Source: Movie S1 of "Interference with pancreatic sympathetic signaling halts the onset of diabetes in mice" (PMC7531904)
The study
The authors use RIP-LCMV-GP mice, in which LCMV infection induces CD8+ T cells against a viral antigen expressed on pancreatic β cells, as a model of type 1 diabetes. They interfere with sympathetic nerve signalling in the pancreas and examine the local immune response.

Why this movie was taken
It is the vehicle-treated control, for comparison with movies of 6-OHDA- and prazosin-treated mice. The pancreas of a living, anaesthetised mouse was held against a coverslip by a vacuum device; imaging in the study was done 10 to 12 days after infection. Intravital confocal z-projection of a field with two islets. Blue: laser reflection, used to show islets. Green: CX3CR1-GFP, macrophages (the text also includes dendritic cells). Red: DsRed, transferred P14 CD8+ T cells specific for the viral antigen. Left panel: merged channels; right panel: apparently the red channel alone. Z-stacks every 20 s; printed clock runs from 0 to 1440 s. No scale bar visible.

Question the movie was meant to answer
Where are the macrophages and the antigen-specific CD8+ T cells relative to the islets, and how do they behave over time?

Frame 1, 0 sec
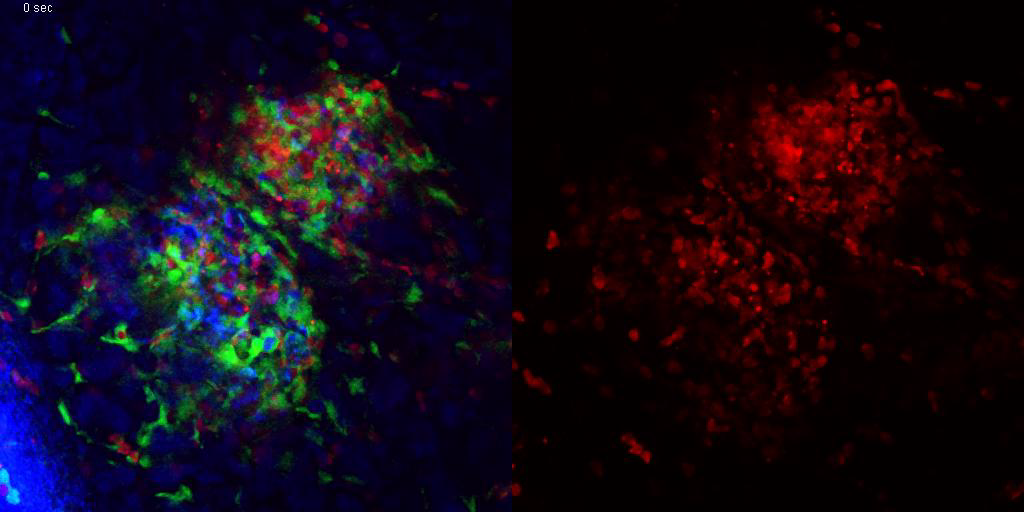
In this pancreas an autoimmune attack on the islets is already under way. Normally the endocrine cells of the islets, mostly insulin-secreting β cells, sit among enzyme-producing acini with a small resident macrophage population, and sympathetic fibres release noradrenaline onto vessels and other cells. In RIP-LCMV-GP mice the β cells also carry a viral glycoprotein, so LCMV infection primes P14 CD8+ T cells that can recognise them as targets. CX3CR1+ macrophages and dendritic cells can take up islet antigen and present it to those T cells. Sympathetic signalling is untouched here, so this animal sets the baseline for the nerve-ablated and α1-blocked mice.

Both cell types are concentrated in the two islets. P14 cells crowd among the reflective endocrine cells, most densely in the upper islet, while CX3CR1-GFP cells pack the interior and margins of both. In the surrounding exocrine tissue, macrophages are sparser, elongated or branched, probably fitted between acini, and P14 cells are scattered. Beside the lower islet, a branched macrophage already has one T cell in its crook, with a GFP-positive process curving over it. This may be antigen-dependent contact, but a z-projection can also stack separate cells. Whether the T cells are arrested or patrolling requires later frames.

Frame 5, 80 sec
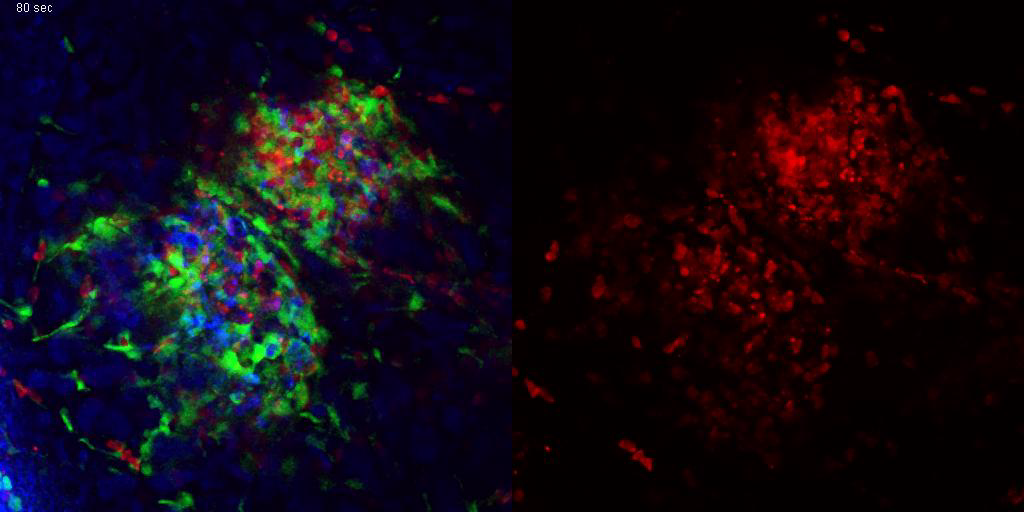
The P14 cells mostly hold their positions over these 80 seconds, so the infiltrate looks like a population staying in the islets rather than streaming through them. Outside the islets, individual T cells and branched CX3CR1-GFP cells keep their neighbours and rough shapes, and the small displacements they share are tissue drift. The T cell on the branched macrophage beside the lower islet is still there. That fits a sustained contact, possibly antigen-dependent, but two stationary cells stacked in depth would look the same.

The macrophages also stay put. In the lower islet, strongly GFP-positive cells still curve around rounded, partly reflective profiles, probably endocrine cells they partly enclose.

A file of P14 cells leading away from the gap between the islets becomes easier to see, perhaps along a vessel or septum, but a slight focus change could explain this. The interval is also short: a slowly crawling T cell might move less than its own length, so true arrest is not yet shown.

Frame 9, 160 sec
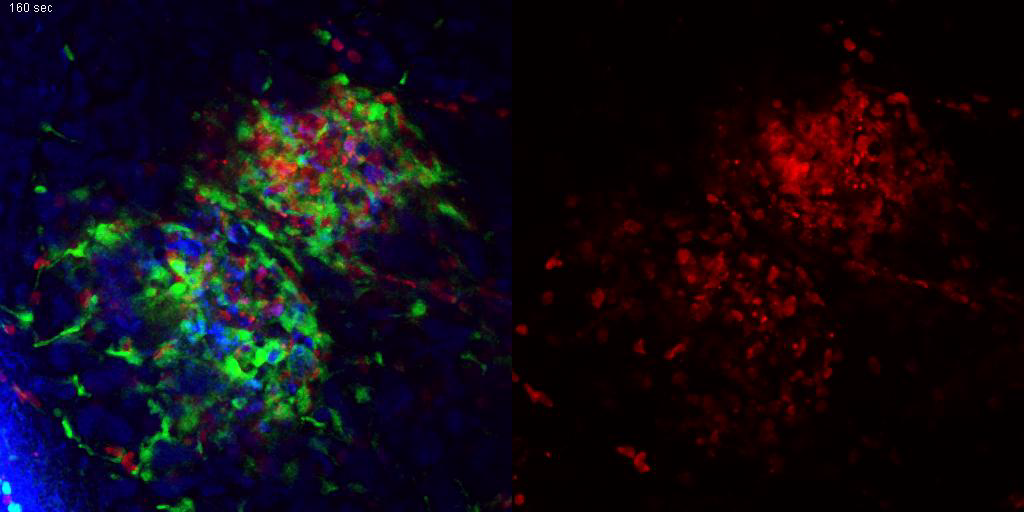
The P14 cells are behaving as a retained population, with small local movements. Over 160 seconds, isolated T cells around the lower islet keep the same macrophage neighbours and shift by no more than about a cell width. In another mouse diabetes model, islet-specific CD8+ T cells averaged about 7 µm per minute in exocrine tissue and about 3.5 µm per minute, mostly arrested, inside islets (PMC5778106). Slow or confined movement is therefore plausible here, though without a scale the speeds cannot be compared directly. Inside the islets, crowding prevents following individual cells.

The T cell on the branched macrophage beside the lower islet remains in its pocket, which strengthens the case for contact without showing antigen recognition. Another, near a macrophage process at that islet's outer edge, folds from upright to more rounded and comes to rest about a cell width lower, against the process, so it is crawling. The oblique row of P14 cells below the islet has also lengthened by a little under a cell width since the start.

The file of P14 cells beyond the inter-islet gap persists, so these are not cells carried freely in blood; they may be adherent in a vessel or lodged along a septum. The macrophages hold their overall arrangement.

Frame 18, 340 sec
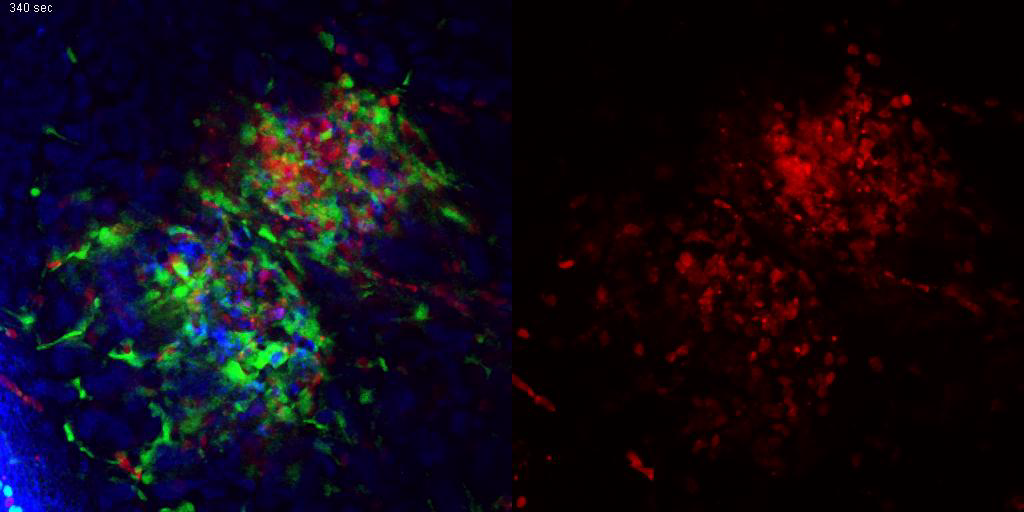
The P14 population is still retained in both islets, but it now looks confined rather than uniformly arrested. The clearest mover is the T cell at the macrophage process on the lower islet's outer edge. It stretches along the process and advances a little more than one cell width toward the islet, mostly between 160 and 280 seconds, then pauses. It probably crawls slowly, with the macrophage as a substrate or a partner it scans. Below the islet, the oblique P14 row shortens again by about a cell width by 320 seconds, so movement there reverses too.

The T cell in the branched macrophage's pocket remains, though dimmer. A neighbour at the tip of an elongated macrophage also dims and looks smaller without disappearing, so it has probably left the best-imaged depth. Farther out, beside the strongly reflective tissue, a second P14 cell comes down to meet the end of an elongated one and the two form a thin streak, consistent with T cells moving in file along a vessel or septum.

The macrophages outside the islets hold position with only modest reshaping, a comparatively stable network. General softening around the upper islet is probably focus drift.

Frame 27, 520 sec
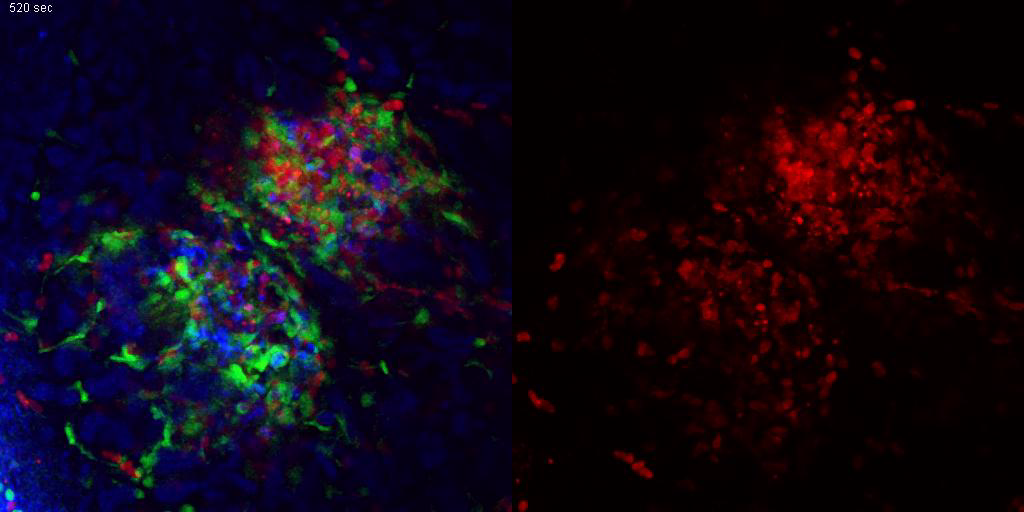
The P14 cells are moving back and forth within small territories rather than travelling. The T cell that had crawled along the macrophage process at the lower islet's outer edge now reverses: from about 400 seconds it backs away and stands upright, and by 520 seconds it is within a fraction of a cell width of where it began the movie, while the process stays nearly in place. That looks like a brief scanning contact that ended, so its earlier advance was not steady entry into the islet.

By contrast, the T cell in the branched macrophage's pocket remains through much brightness flicker, so long-lived and transient associations probably coexist. Below that islet, the P14 row beside macrophages lengthens again from about 400 seconds, its outer cell advancing by roughly a cell width, perhaps following a tissue boundary. By the reflective tissue, the streak comes apart as the second P14 cell draws back toward the edge of the field and leaves the first alone.

Macrophages outside the islets keep their branches and positions, and both islets retain their dense infiltrates.

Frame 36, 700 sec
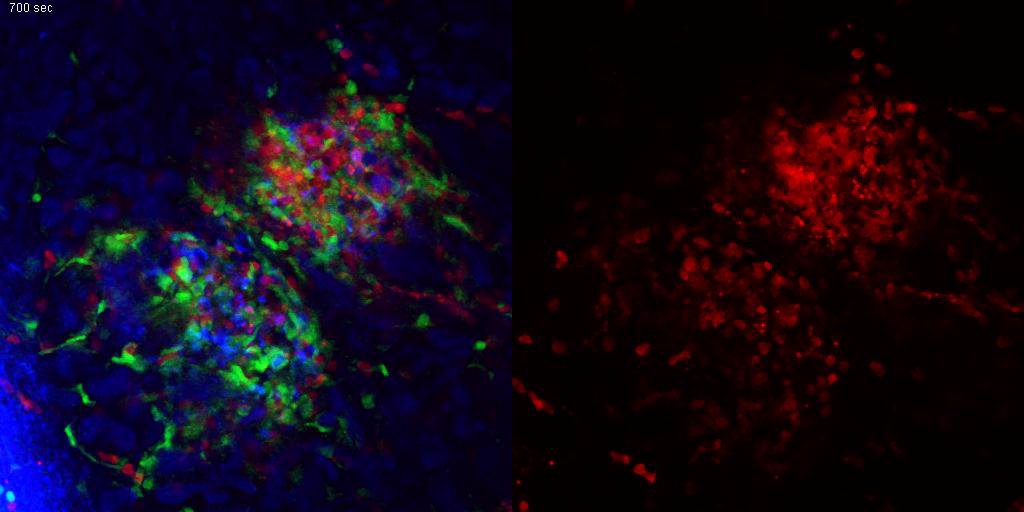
The P14 cells below the lower islet now come apart along their shared path. The outer cell of the oblique row keeps advancing until about 620 seconds, roughly two cell widths beyond where the row was most compact, and a gap opens behind it. It then holds there, so this is movement along a line, probably a vessel or septum, without dispersal.

The T cell at the outer macrophage process has stopped after backing off. From about 600 seconds it stays within a fraction of its own width and does not re-engage, so it alternates between crawling and arrest.

The branched macrophage beside the lower islet still holds its T cell. The GFP-positive process continues to curve along one side, as it did at the start, and a thin GFP-positive lip shows on the far side around 640 seconds. The lip is compatible with a macrophage folding around its partner, as in prolonged scanning, but GFP signal dims over much of the field to about 600 seconds as the imaged depth shifts, so it need not be new. The file beyond the inter-islet gap looks more continuous, which sharper focus may also explain. Both dense infiltrates remain in place.

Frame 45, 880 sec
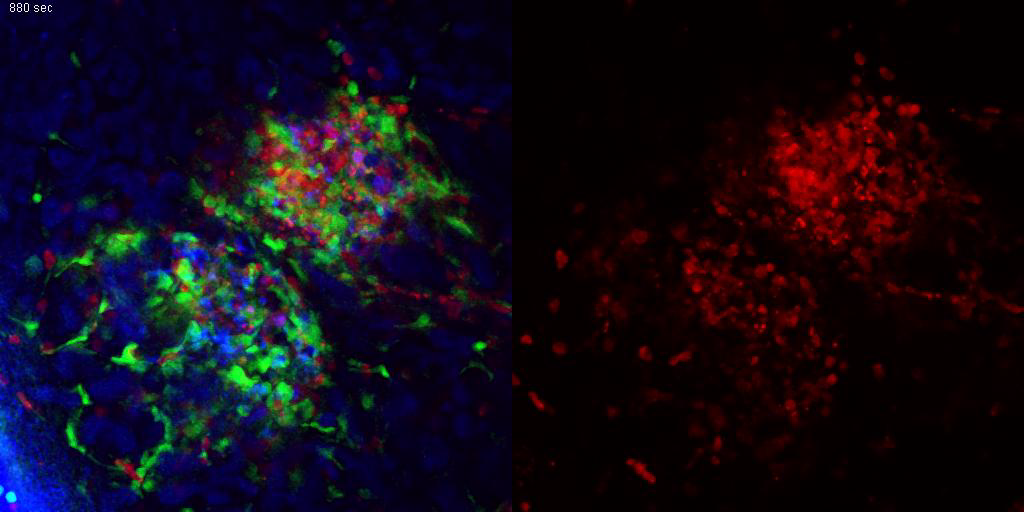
The P14 cells continue to move within shared territories, even reversing course. Below the lower islet, the cell that had moved ahead along the oblique line turns back, mostly between 720 and 800 seconds, and the row then stays as one compact, slanted cluster beside the macrophages. The earlier separation was therefore a temporary rearrangement, probably along a tissue boundary or vessel that channels their crawling. By the reflective tissue, the second P14 cell again meets the first around 720 to 780 seconds and then draws back toward the edge of the field, the same to-and-fro in file.

The T cell in the branched macrophage's pocket keeps its place, and by 840 to 880 seconds it lies partly beneath a thick GFP-positive hook. Nearby cells grow clearer over the same minutes, so the hook's prominence may reflect imaged depth more than a closing process. Prolonged contact remains likelier than engulfment, but the projection cannot settle it.

The T cell at the outer macrophage process has now barely moved for about five minutes. Macrophages outside the islets largely keep their form, and neither islet visibly loses its infiltrate.

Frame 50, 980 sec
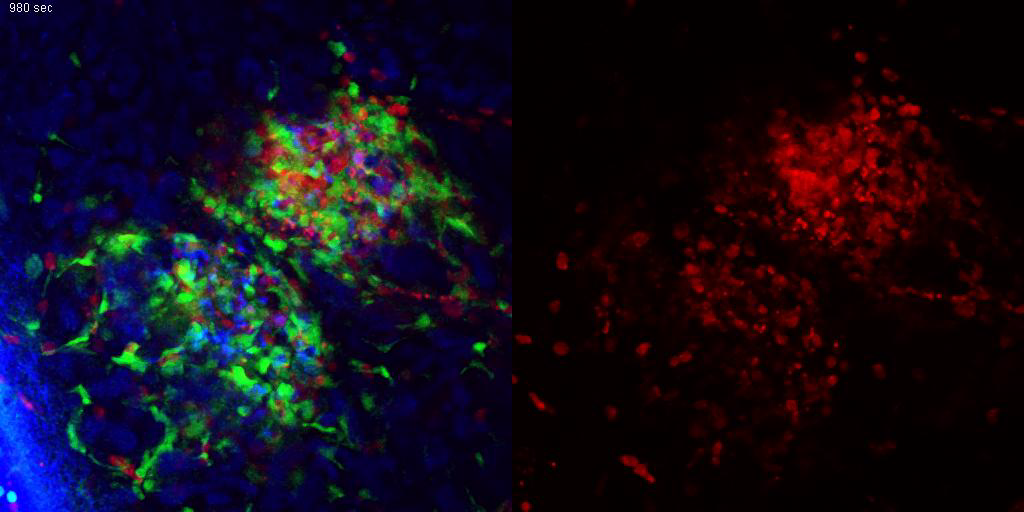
The P14 infiltrate remains confined over these 100 seconds, but its local shuttling resumes. Below the lower islet the slanted cluster is no longer at its most compact: from about 920 seconds its outer cell begins another advance along the same line, by a little under a cell width. Other T cells outside the islet keep the same macrophage neighbours, and the elongated cell by the reflective tissue stays in place.

The T cell in the branched macrophage's pocket is still there after more than 16 minutes. The GFP-positive hook fades at 920 and 960 seconds and is back at 940 and 980, and neighbouring macrophages and T cells dim and recover at the same moments. The imaged depth is therefore probably moving, rather than the macrophage opening and closing its hold, so these fluctuations argue neither for release nor for engulfment. The T cell's persistence is the sturdier evidence for contact.

The other macrophages keep their branches around the acini, and neither islet visibly loses its P14 cells.

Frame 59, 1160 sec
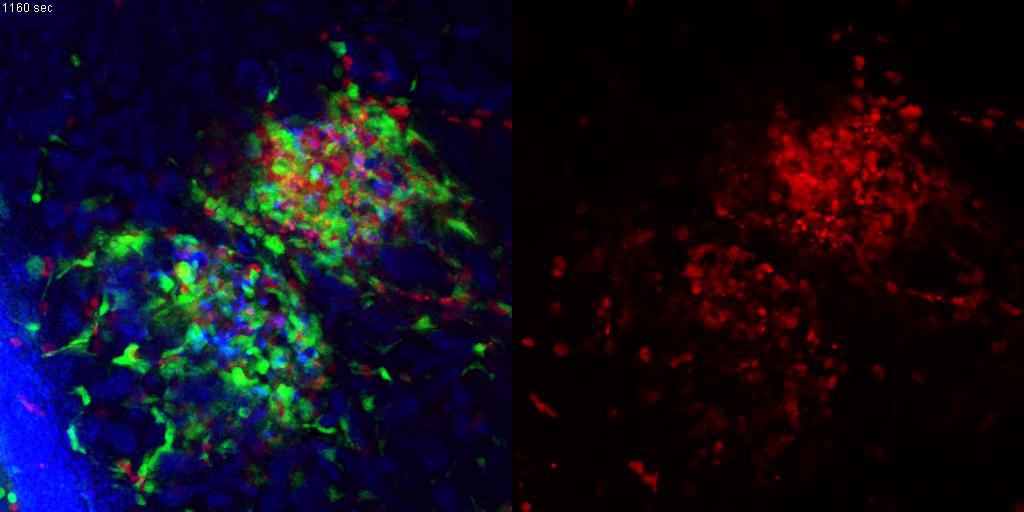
The P14 cells continue to reshape and shift locally without leaving their territories. The row below the lower islet completes another excursion: its outer cell reaches its farthest point at about 1040 to 1060 seconds, then pulls back by about a cell width by 1160, leaving a shorter, steeper cluster. Advance and retreat have now happened repeatedly on the same line, so these cells probably patrol a short channel rather than pass through it.

At that islet's outer edge, the T cell that backed off the macrophage process starts to move after its long pause, drifting by about half its length and pressing against a rounded, weakly GFP-positive cell. It looks two-lobed at the border. It may be probing a new neighbour, but two overlapping T cells would look similar.

That rounded cell, P14 signal along a nearby elongated macrophage, and a round P14 cell beside an acinus all become clearer from about 1040 seconds. Because they do so together, a change in imaged depth explains this better than separate arrivals.

The T cell in the branched macrophage's pocket remains after 19 minutes under a clear GFP-positive hook, again alongside that brightening. This favours prolonged contact without proving antigen recognition.

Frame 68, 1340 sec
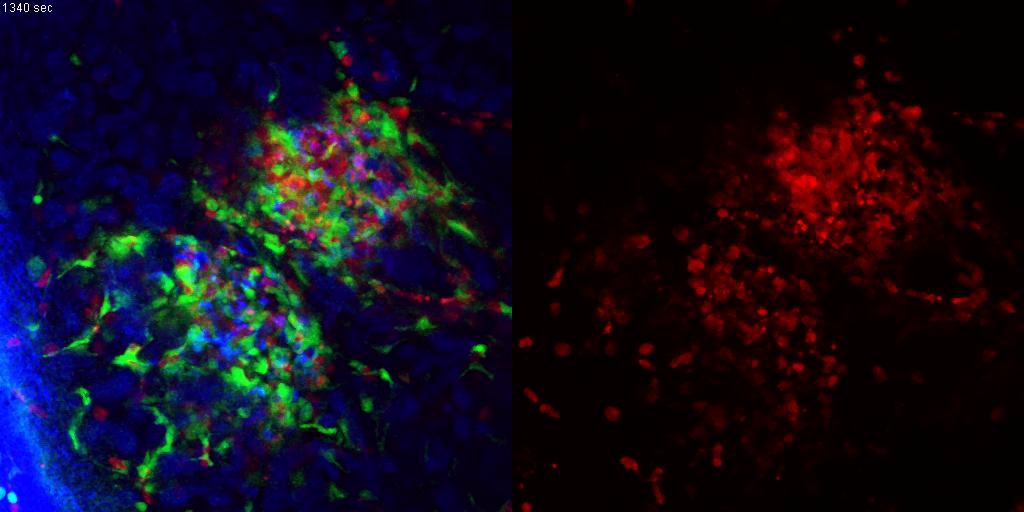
The P14 cells keep shuttling, and the group below the lower islet now splits in two directions. It is compact until about 1260 seconds; then its outer cell leaves along the familiar oblique line while the other cells stream past a rounded CX3CR1-GFP cell, away from the islet, and by 1320 a clear gap lies between them. Earlier separations stretched one line, whereas this time the rear cells take another path. Beside the reflective tissue the second P14 cell is again in file with the first, from about 1240 seconds.

At the outer edge, the two-lobed T cell becomes a single elongated, oblique profile by about 1240 seconds and slides roughly a cell width around the border of the weakly GFP-positive cell, so it crawls along its neighbour.

The T cell in the branched macrophage's pocket remains after 22 minutes. A second P14 signal, first a faint tail below it and from about 1280 seconds a separate elongated body, appears over the macrophage's own cell body. It could be another T cell crawling across or beneath the macrophage, part of the same T cell, or less likely ingested material. The hook flickers with its neighbours and does not report release. Neither infiltrate visibly empties.

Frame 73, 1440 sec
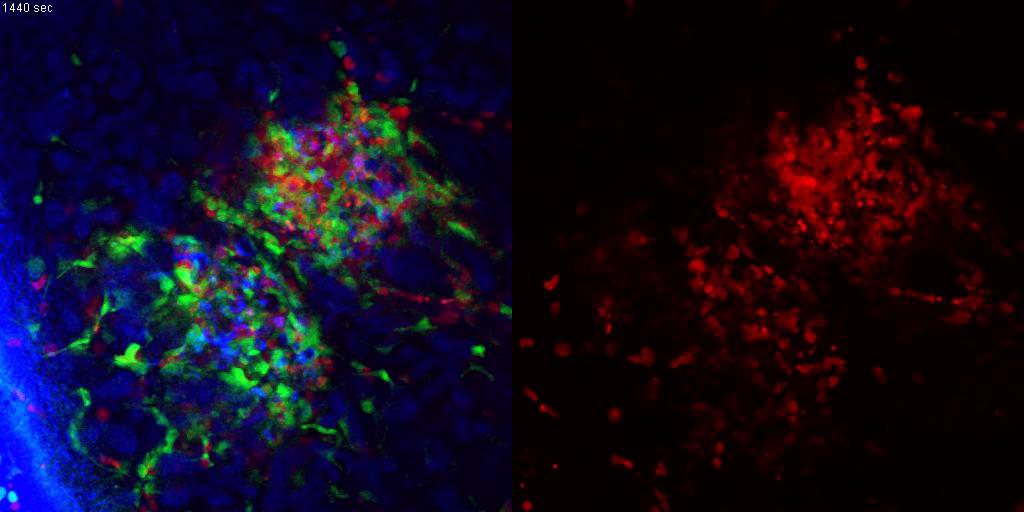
The P14 infiltrate ends the 24 minutes still dense in both islets, with the T cells that can be followed moving only locally. In the branched macrophage beside the lower islet, the pocket T cell now lies partly beneath the GFP-positive hook, and the second, elongated P14 body over the macrophage's cell body comes to touch it by about 1400 seconds. The macrophage may therefore be engaging two T cells, or one stretched cell. The hook's return still coincides with shifts in imaged depth, so it does not show the process moving, and engulfment is not excluded.

Below that islet, the outer P14 cell moves a little farther along its line and the others lie beyond the rounded CX3CR1-GFP cell, so the former cluster is the most dispersed it has been. At the outer edge, the mobile T cell slips around to the underside of the weakly GFP-positive cell. Macrophages outside the islets largely hold their positions throughout and rearrange less than the T cells around them.

This baseline with intact sympathetic signalling is thus a dense infiltrate among macrophages, with confined movement where cells can be followed. Local antigen or chemokine cues probably retain the T cells, but this movie shows neither antigen recognition nor β-cell killing, and cannot by itself reveal what the nerves contribute.

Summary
In this diabetes model, LCMV-primed P14 CD8+ T cells can recognise viral antigen on β cells, and CX3CR1-GFP phagocytes can sample islet material and may present it. From 0 s both populations are concentrated in the two islets; macrophages in the exocrine tissue are sparser and often branched, with scattered P14 cells. Both dense infiltrates persist to 1440 s, with only local movement among T cells that can be followed. One at the lower islet's outer edge advances along a macrophage process by 280 s, is back near its start by 520 s, pauses for more than five minutes, then slides around a weakly GFP-positive cell. P14 cells below that islet repeatedly extend along one line (farthest near 140, 620 and 1050 s) and retract, then split in two directions from 1280 s. Another stays in a macrophage pocket throughout, under a GFP-positive hook present from the start; a second P14 body appears over that macrophage from about 1280 s. Macrophages mostly hold position. Retention by antigen, chemokines or adhesion is probable but untested here.

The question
The movie answers the question partly. Location is clear: at 0, 700 and 1440 s, P14 cells and macrophages intermingle inside and around both islets, with fewer in exocrine tissue. Behaviour is clear only for isolated cells: T cells outside the lower islet crawl, pause, reverse or stay beside macrophages (280, 520, 700, 1050, 1160 and 1340 s), while most macrophages keep their positions and modestly reshape. Inside the islets, crowding, projection and depth drift prevent tracking. In the lower islet the P14 pattern still changes faster than the macrophage pattern (correlation after four minutes 0.68 against 0.87), so T cells there probably rearrange too; in the upper islet both change alike and depth drift cannot be excluded. Persistence of the infiltrate therefore does not mean arrest. In another diabetes model, CD8+ T cells were also slower in islets than in exocrine tissue (PMC5778106). Contact is plausible but unproven; antigen recognition and killing are not reported. In the 6-OHDA movie CX3CR1-GFP cells look far sparser, but one field per treatment cannot establish the effect of sympathetic signalling.

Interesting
1. The islets differ: P14 signal is denser in the upper one, while the lower has prominent GFP-positive cells around rounded profiles. They may be at different stages of attack. The difference is fairly certain in this projection, its cause uncertain. Insulin, antigen and T-cell counts across whole islets, staged by day, would test it.

2. P14 cells lie in files beyond the inter-islet gap and beside the reflective tissue, and shuttle along a line below the lower islet, turning back every few minutes. Vessels or septa may guide them. The shuttling is fairly certain, the guiding structure unknown; the gap file's clearer appearance later may be focus. Vascular dye, collagen imaging and 3D tracking would distinguish the routes.

3. A macrophage keeps one T cell for 24 minutes, and a second P14 body joins it near the end. This may be sustained antigen presentation, non-specific retention or, less likely, uptake of T-cell material. Persistence is fairly certain and true contact moderately so. The hook's fading and returning is mostly a depth effect, since neighbouring cells flicker with it. Thin optical sections, a calcium reporter in P14 cells and MHC-I blockade would test it.

